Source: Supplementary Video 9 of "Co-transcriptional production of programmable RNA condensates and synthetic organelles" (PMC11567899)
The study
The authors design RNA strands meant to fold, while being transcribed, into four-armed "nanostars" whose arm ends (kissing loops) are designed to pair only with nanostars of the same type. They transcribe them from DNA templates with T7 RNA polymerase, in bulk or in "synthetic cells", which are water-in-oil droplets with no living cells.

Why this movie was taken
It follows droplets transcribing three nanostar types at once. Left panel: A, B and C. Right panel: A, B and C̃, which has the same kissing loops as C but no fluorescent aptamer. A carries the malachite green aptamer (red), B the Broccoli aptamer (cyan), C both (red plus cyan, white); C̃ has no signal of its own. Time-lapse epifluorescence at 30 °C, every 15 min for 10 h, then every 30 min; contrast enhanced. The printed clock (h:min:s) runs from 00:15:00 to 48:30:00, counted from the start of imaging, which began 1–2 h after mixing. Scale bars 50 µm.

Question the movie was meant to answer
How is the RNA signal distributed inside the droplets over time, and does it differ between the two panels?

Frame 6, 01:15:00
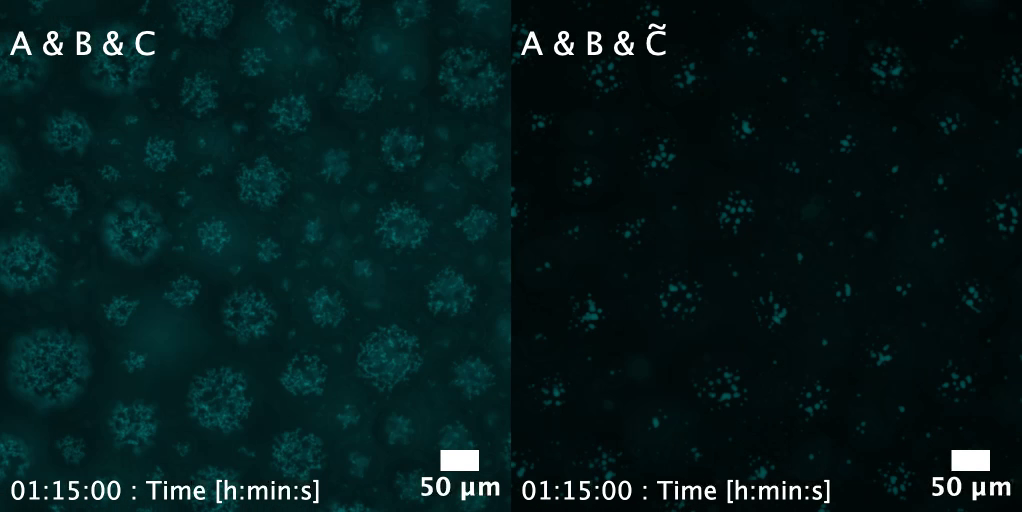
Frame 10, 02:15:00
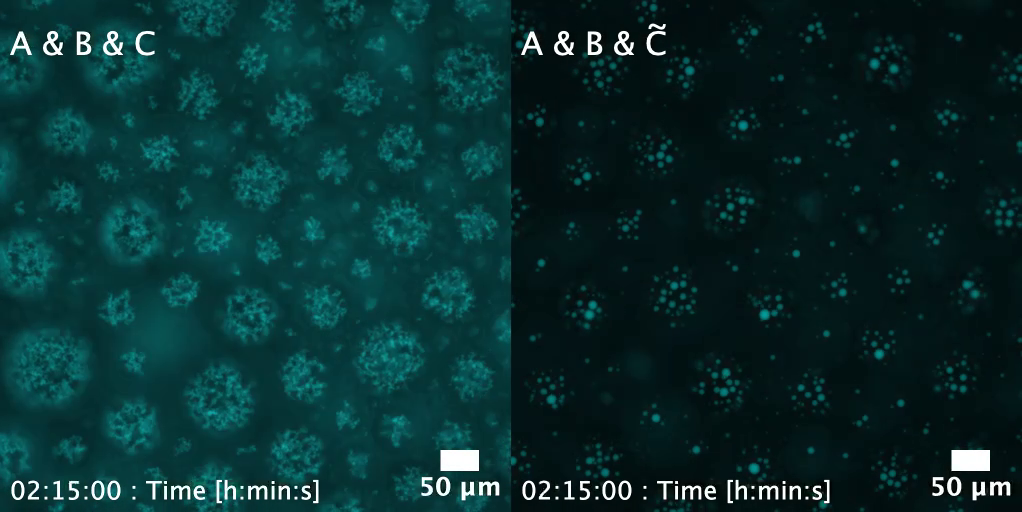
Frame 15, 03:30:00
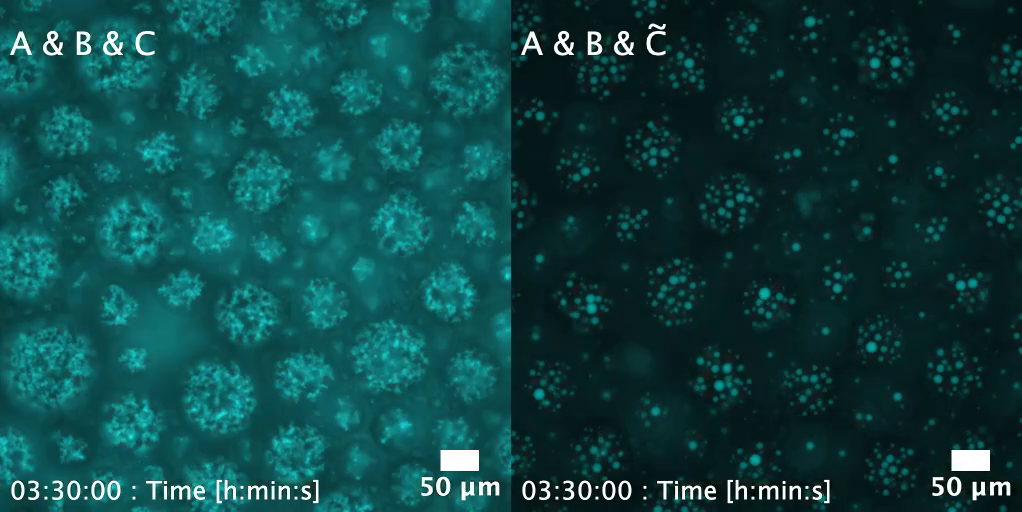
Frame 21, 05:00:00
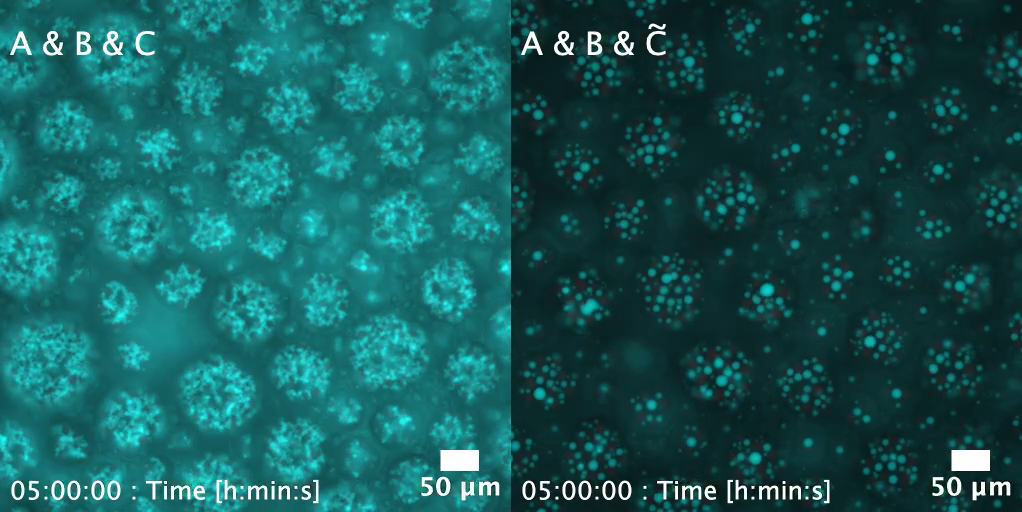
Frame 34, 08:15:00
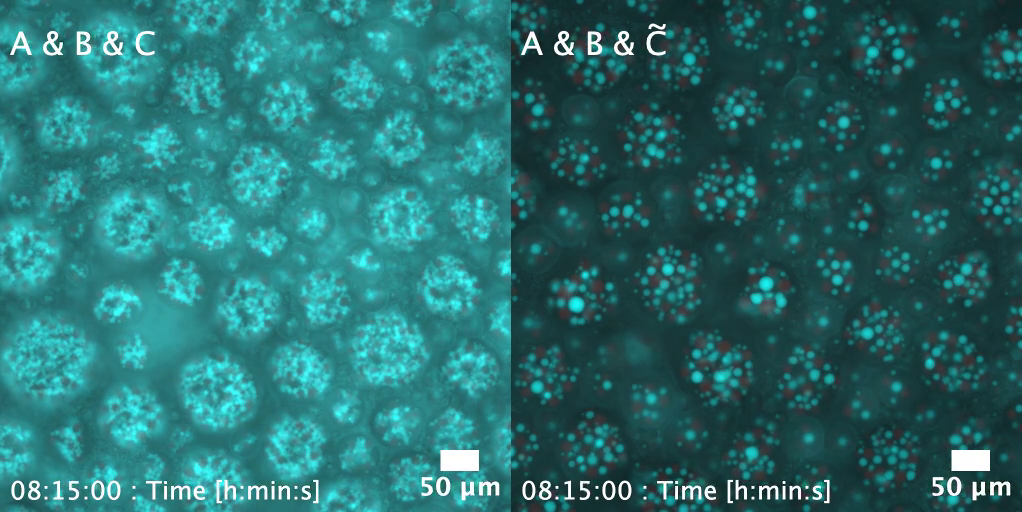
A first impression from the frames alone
Same kissing loops, different material: C droplets stay fine-grained while C̃ droplets coarsen into a few large liquid bodies. Seen: by 01:15 the A, B and C droplets hold a branched Broccoli mesh, while the C̃ droplets hold compact bodies. At 48:30 the first still hold many small grains, and the second hold a few large round A and B bodies. C and C̃ share loops, so loop identity alone does not set the texture. Inference: the aptamer inserts could stiffen C or add contacts. Alternatively, C may be made in larger amounts or condense early enough to jam A and B. A label would then be altering the physics it is meant to report.

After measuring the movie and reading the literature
Two RNA versions: small grains or large blobs
When one of three RNA building blocks is the version carrying two glowing tags, the RNA blobs inside droplets stay small and numerous for two days, while a redesigned tag-free version with the same sticky ends lets the other two merge into fewer, larger round blobs, as the paper itself reports.

The observation is real, and the source paper already reports it with the same central inference. What is not tested, here or in the figures I opened, is the cause: no C̃ alone, no C̃ yield (C̃ is absent from RNA gel S3, a check, and from the kinetics in S43), and no C with a single aptamer.

Seen: with C, RNA is a branched mesh by 01:15 and a packed mass of small red, cyan and white grains at 48:30; with C̃, visible A and B are compact early and end as fewer, larger round bodies. The early contrast is partly unfair, because left cyan sums B and C. I therefore measured A-only and B-only bodies. At 48:30 area-weighted diameters were 12.0 and 11.9 µm with C, 20.8 and 18.7 µm with C̃. In 40-80 µm clusters the largest A body was 14.5 vs 22.4 µm (24 vs 9 clusters); 7 of 9 C̃ clusters exceeded every C cluster, and 21 of 21 did at 26:30. B agrees late (4 of 9), but its early counts do not differ and one early size test was null. All this is one field per condition, and no other movie contains C̃.

C is slow or fine-grained in 3 of 3 opened movies that contain it, and A/B droplets without it are round-bodied in 2 of 2. The likeliest account is that C is a slowly relaxing network that obstructs fusion of A and B; obstruction is inferred. Against a C-only account, C alone in droplets is mostly compact by 48:30, so lasting fine grains need the three-phase mixture. C̃ droplets also keep several bodies, so C̃ may slow merging too.

The paper says most of this: the S41 legend blames the stiffness of C for longer relaxation and many smaller condensates; the text says aptamers may affect coarsening kinetics; Fig. 1c gives C the highest melting temperature; S25 names stiffness plus multiple species; Fig. 3h shows one body of each type at 2 weeks.

One caution remains: C̃ keeps the four loops but shares only 105 of its 240 nt with C in 16-mers, so stems changed as well as labels. That stems matter at fixed loops is known from PMC11289419. This is a weak point of a control, not a new phenomenon, and interest is low.

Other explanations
(1) Unequal RNA amount or timing. Templates are 1:1:1 and the ternary set has one listed delay, 01:00. C̃ is missing from the denaturing RNA gel S3 (lanes A, Ā, B, B̄, C, L) and S43 plots only A+B+C, so this is open. Against: C alone is already a mesh. About 15% as main cause.
(2) Changed arm stems rather than aptamers as the molecular reason. For: checks. No test. About 30%. This competes with the aptamer reading, not with slow C.
(3) Contacts of C with A and B through shared arm sequence: C shares 142 nt with A and 184 with B, C̃ 155 and 136. Similar for A, somewhat more for C with B; weak, since C is slow alone. Under 10%.
(4) Display, label overlap or cluster size: does bias the early mesh contrast; rejected for domain size by A-only and B-only segmentation, three thresholds and size-matched clusters and by the pristine images of S41. Under 5%.

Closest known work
PMC11567899 (source; opened): the same comparison, observation and aptamer inference. Left over here: domain sizes per cluster, and the point that C̃ has other arms too.
PMC11289419 (opened, passages): nearest outside paper; at fixed kissing loops, stem sequence and length change RNA condensate formation and morphology. Same principle; different nanostars, annealed, no three-phase droplets, no aptamer-free twin in the passages read.
PMC13680278 (opened, passages): mutated nanostars derived from the source design form vacuoles; no aptamer-free coarsening comparison in the passages.
PMC13293865 (opened, passages): fusion and FRAP of Broccoli-labelled RNA condensates; no aptamer-free comparison in the passages.
PMC11191694, PMC10321217: abstracts only, not opened.

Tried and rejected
Autocorrelation width did not separate the panels late, and blob-scale detection was mixed, probably because cluster size and out-of-focus haze dominate; replaced by colour-resolved segmentation, checked on an overlay and by threshold sweep. B counts and early B sizes were partly negative and are reported. Shared-sequence bridging does not clearly discriminate C from C̃. Cluster size is the RNA footprint, not the droplet outline; with C̃ dark, footprints on the right may be underestimated or split, which is one reason only 9 clusters of 40-80 µm remain at frame 194. Watershed counts in the crowded left panel are approximate.

